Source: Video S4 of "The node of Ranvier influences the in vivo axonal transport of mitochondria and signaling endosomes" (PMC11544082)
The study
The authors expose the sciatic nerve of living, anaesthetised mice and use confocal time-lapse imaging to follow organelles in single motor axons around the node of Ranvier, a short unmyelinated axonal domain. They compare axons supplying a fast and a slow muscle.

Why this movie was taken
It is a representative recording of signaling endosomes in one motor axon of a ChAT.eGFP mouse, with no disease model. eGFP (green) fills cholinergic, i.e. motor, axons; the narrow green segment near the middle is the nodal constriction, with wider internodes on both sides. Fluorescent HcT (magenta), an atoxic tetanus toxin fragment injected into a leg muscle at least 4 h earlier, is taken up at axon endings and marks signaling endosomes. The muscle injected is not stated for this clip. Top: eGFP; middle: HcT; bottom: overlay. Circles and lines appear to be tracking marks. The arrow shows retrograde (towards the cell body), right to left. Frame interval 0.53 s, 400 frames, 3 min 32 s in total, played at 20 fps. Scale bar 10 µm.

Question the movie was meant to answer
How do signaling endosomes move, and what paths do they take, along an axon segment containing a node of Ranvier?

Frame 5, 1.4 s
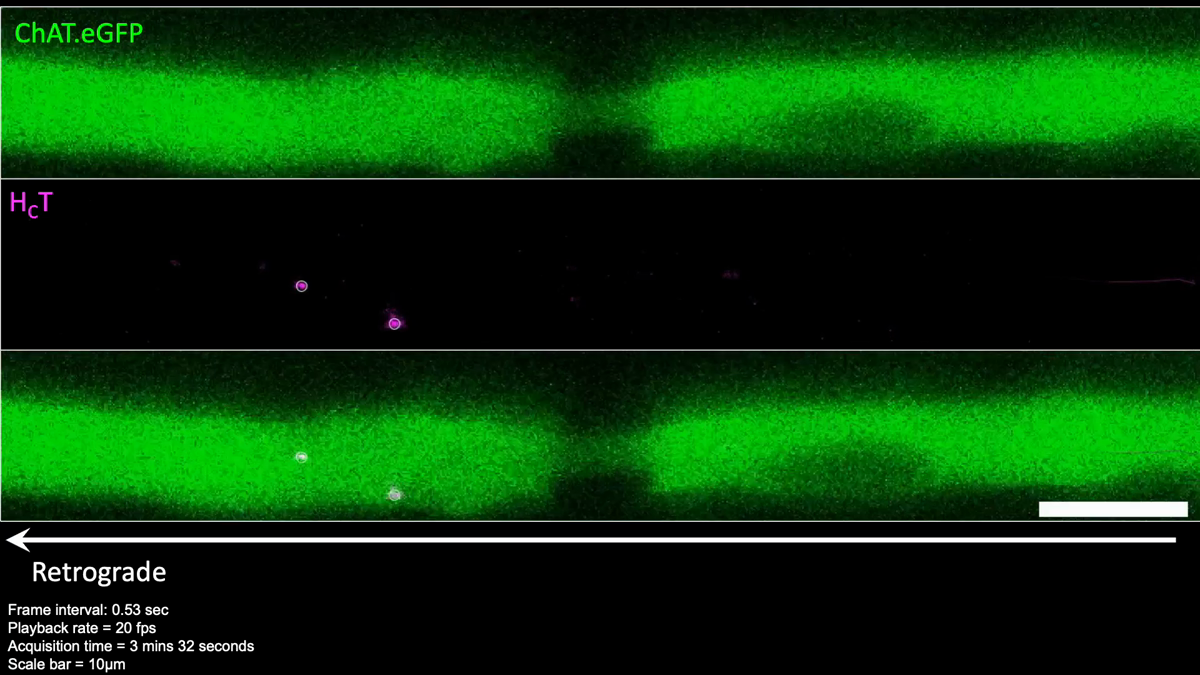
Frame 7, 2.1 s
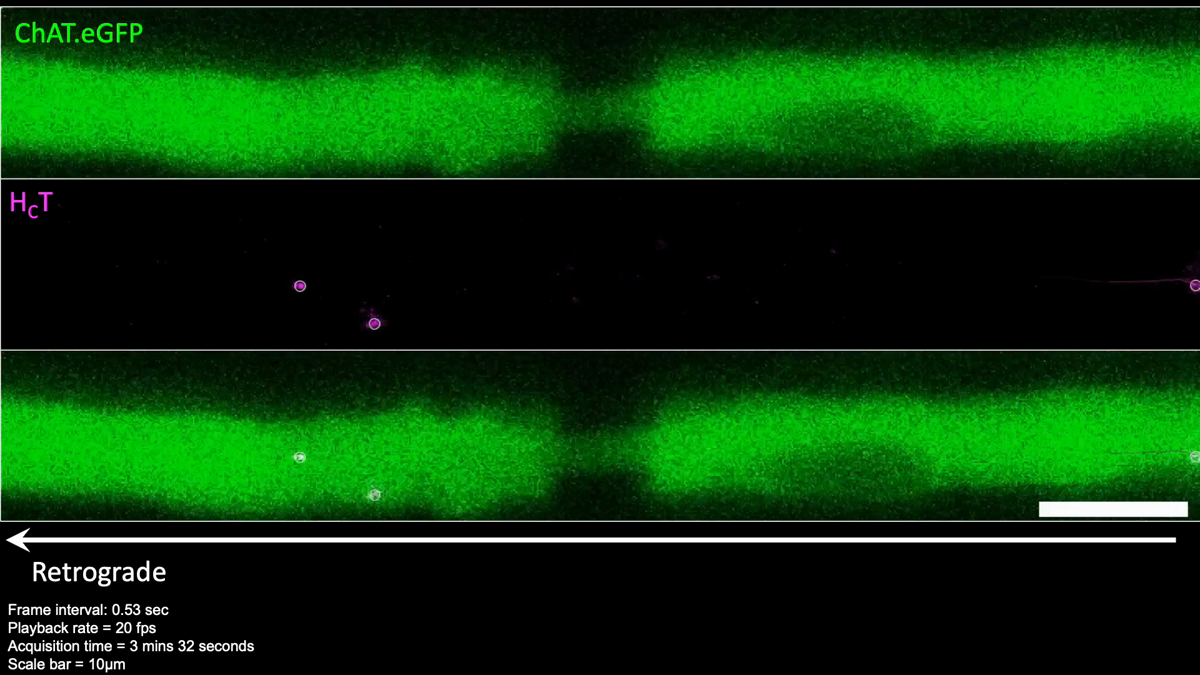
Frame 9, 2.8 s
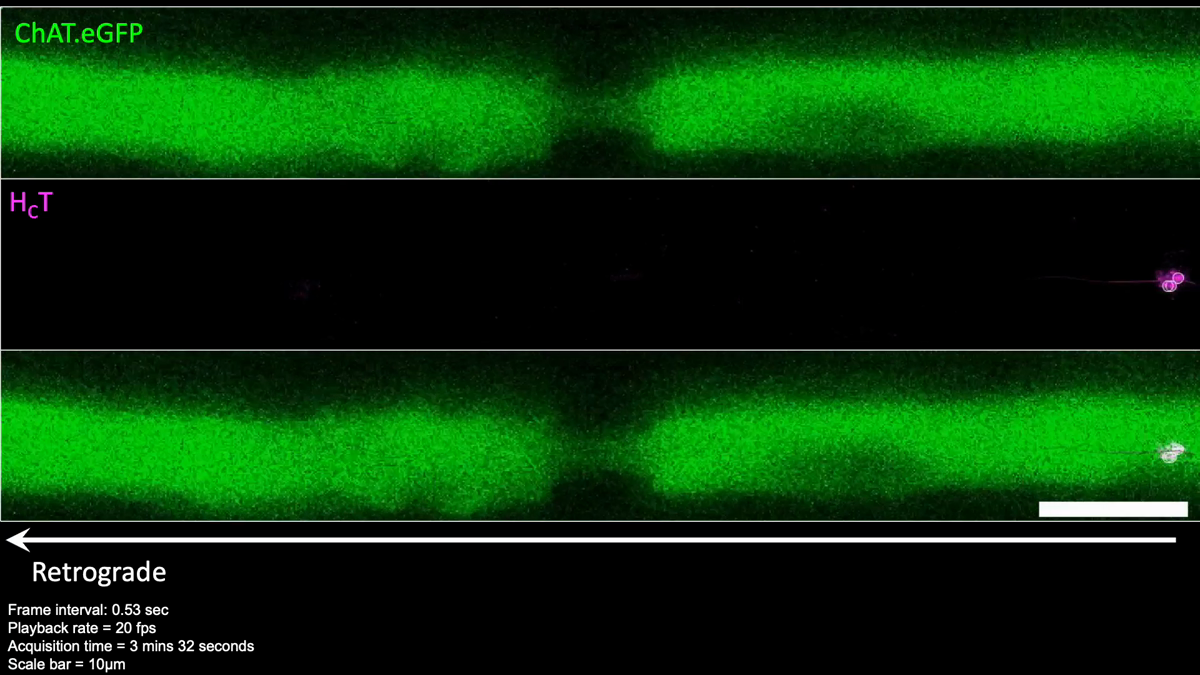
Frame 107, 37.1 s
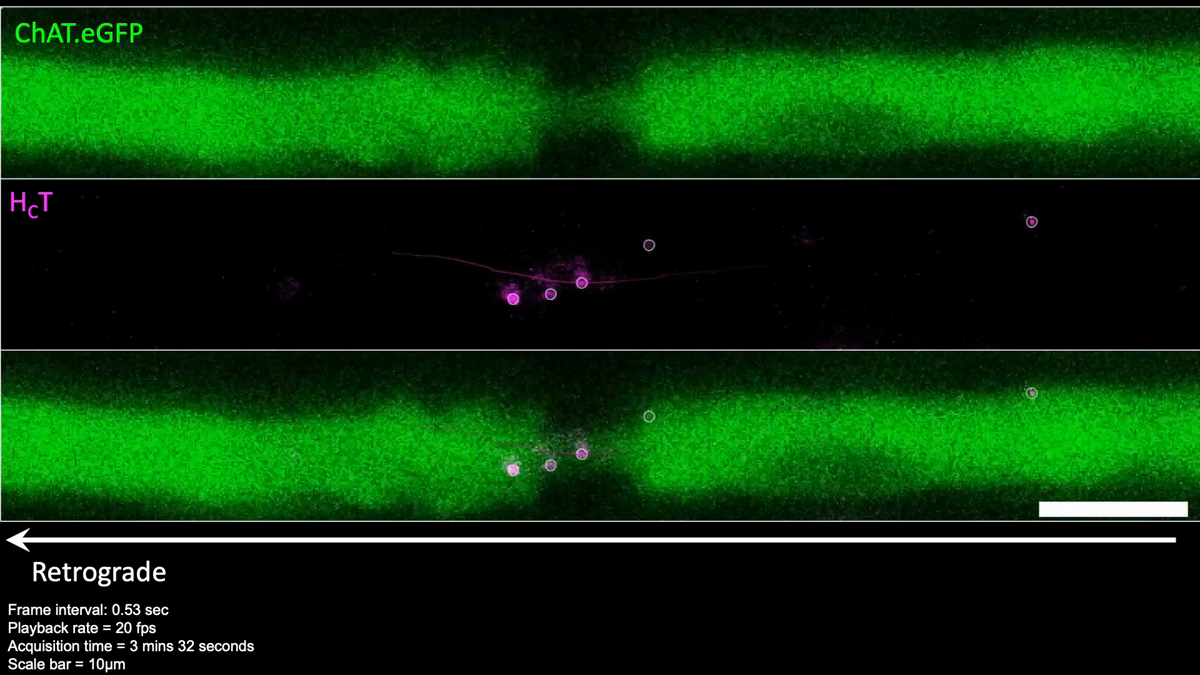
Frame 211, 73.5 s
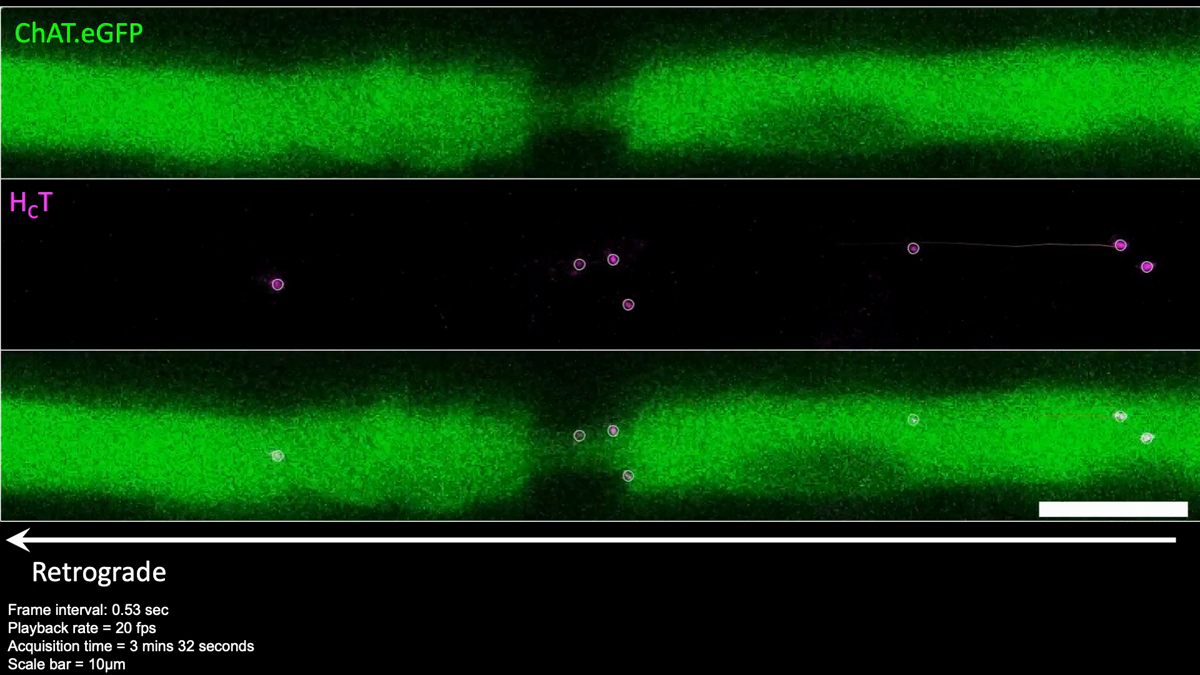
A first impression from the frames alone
The long-parked HcT site regains a bright spot as a convoy gathers on it, so it may capture or be refilled by passing endosomes. The spot fades to haze after about 22 s and is still faint at 36-37 s, while convoy carriers in the neck are very bright. At 48.3 s four tracked carriers sit within about 2 µm of the site, with a fifth a few µm ahead. At 54.2 s others have moved on and one marked spot remains at the site. It is again bright at 60.5 s and later. Inference: a convoy member may have been captured, exchanged cargo with a resident compartment, or fused with it, instead of one endosome staying parked for 212 s. Return of the same endosome to the focal plane is the main alternative.

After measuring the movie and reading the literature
Parked endosome leaves focus, then returns
In one mouse nerve axon a motionless labelled endosome looks as if it is refilled by a passing group of endosomes, but the axon's own green signal dims and recovers at the same times and the spot is no brighter just afterwards, so a focus change is the likely explanation.

What cannot be tested comes first: depth was not recorded, and this is one spot in one axon, so focus remains an inference.

In this motor axon a labelled endosome sits still about 17 µm on the soma side of the node. The first reader saw it fade after 22 s and reappear as a convoy of bright endosomes arrived, and asked whether it had captured or been refilled by one.

The fading and return are real. The core signal falls from 7.8k display units to 1.5k at 30-40 s and 0.2k at 40-44 s, and is back at 7.0k at 50-52 s. The axon's eGFP, a separate channel, dips in both of the spot's two fades. The two signals move together over the movie (rho 0.72-0.81 in 38 blocks, depending on detrending, better than every circular shift), in both halves of the axon, and still do with the convoy episode removed (0.57-0.90). While dim, the spot is a broad haze in the same place, seen at 34-39 s when the convoy was at least 12 µm away. The convoy itself blurs and resharpens. Only one of the two returns coincides with a convoy.

The convoy also moves on. Of the spots near the site at 48.3 s one is the resident; all three separately linked blobs leave. One blob is sometimes double, so the total is uncertain by one. Each carries 14-31k units; the resident reads 7.8k before and 7.2k after. Nothing like a whole carrier was added, although a small transfer would be invisible.

Some measurements do not fit neatly. The haze almost disappears at 41-44 s. The spot is brighter after 138 s (11-12k) than at the start. Another parked spot later fades while eGFP is flat, and a haze at the axon's lower edge rose in good focus as well as bad. These lower the confidence to about 90% but do not point to capture.

In the other live clips no capture by a resident spot was demonstrated (0 of 3 examined). The one clear crossing that could be measured left no step (mmc7), while in mmc3 a bright spot appeared and later left, showing that carriers can stop for a time. The paper's Figure 3B already shows a paused endosome on the soma side being passed by another, Methods allow for breathing and pulsing motion, and a protocol for the method warns of breathing and drift.

The observation stands; capture or refilling is not supported. What remains is a parked endosome probably seen through a shifting focal plane.

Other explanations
(a) A convoy member stopped or was captured at the site (about 4%). For: return coincides with passage; temporary stopping of carriers is seen in mmc3; the convoy count is uncertain by one because B is sometimes double. Against: haze in place before arrival; same lateral position to about 2 px; convoy tracks mostly 12-40 px (0.8-2.7 µm) to one side; 3 of 3 linked blobs leave; carriers are about 2-4 times brighter than the returned spot.
(b) Partial cargo transfer to a resident compartment (about 4%). For: B passes close and blobs overlap at 46-49 s; the spot is brighter later (11-12k after 138 s). Against: 7.8k before and 7.2k after the convoy; the later rise comes about 90 s afterwards with the second eGFP recovery. Small transfers are below what this compressed display can show.
(c) The first endosome left and another parked in the same place (about 1%). Against: haze in place until about 41 s. The near-blank at 41-44 s keeps it alive.
(d) Lower laser power or a compression artefact (about 1%). Against: the spot broadens, and convoy blobs in the neck stay at 107-126 at 33-39 s in many frames while the site is dim.

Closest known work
Nearest opened: PMC11544082 (source). Same: paused endosomes passed by moving ones, and breathing/pulsing motion acknowledged. Differs: fading of a parked spot is not discussed.
PMC7116510 (opened): method protocol; Note 14 says breathing motion and sample drift have a large effect at high magnification. Same artefact source; the passages read analyse no parked endosome.
PMC4666412 (opened): earlier HcT imaging method; lists stationary cargo and stop length as measurable. No capture in the passages read.
PMC5333613, PMC7187339 (not opened; abstracts): intravital transport and motion-artefact reviews.
PMC12005423, PMC6884526 (not opened; abstracts): endocytic/autophagic organelle separation or fusion in axons.
Left as new: nothing biological; only that this particular fade in Video S4 follows eGFP.

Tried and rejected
Notch contrast as focus gauge: weak (0.43), confounded by drift. eGFP texture: no clear signal; neck brightness: dominated by slow decline. Axon-edge profile: changed by lateral drift. Lower-edge haze as a reciprocal focus control: dropped because it also rose at 10-22 s. Second parked spot as an independent focus control: appears only near the end of the second dip and later fades without an eGFP change. Wide-aperture flux at 46-49 s: contaminated by the convoy. Every second file frame was available (0.70 s steps), so a few links cross a blurred frame.

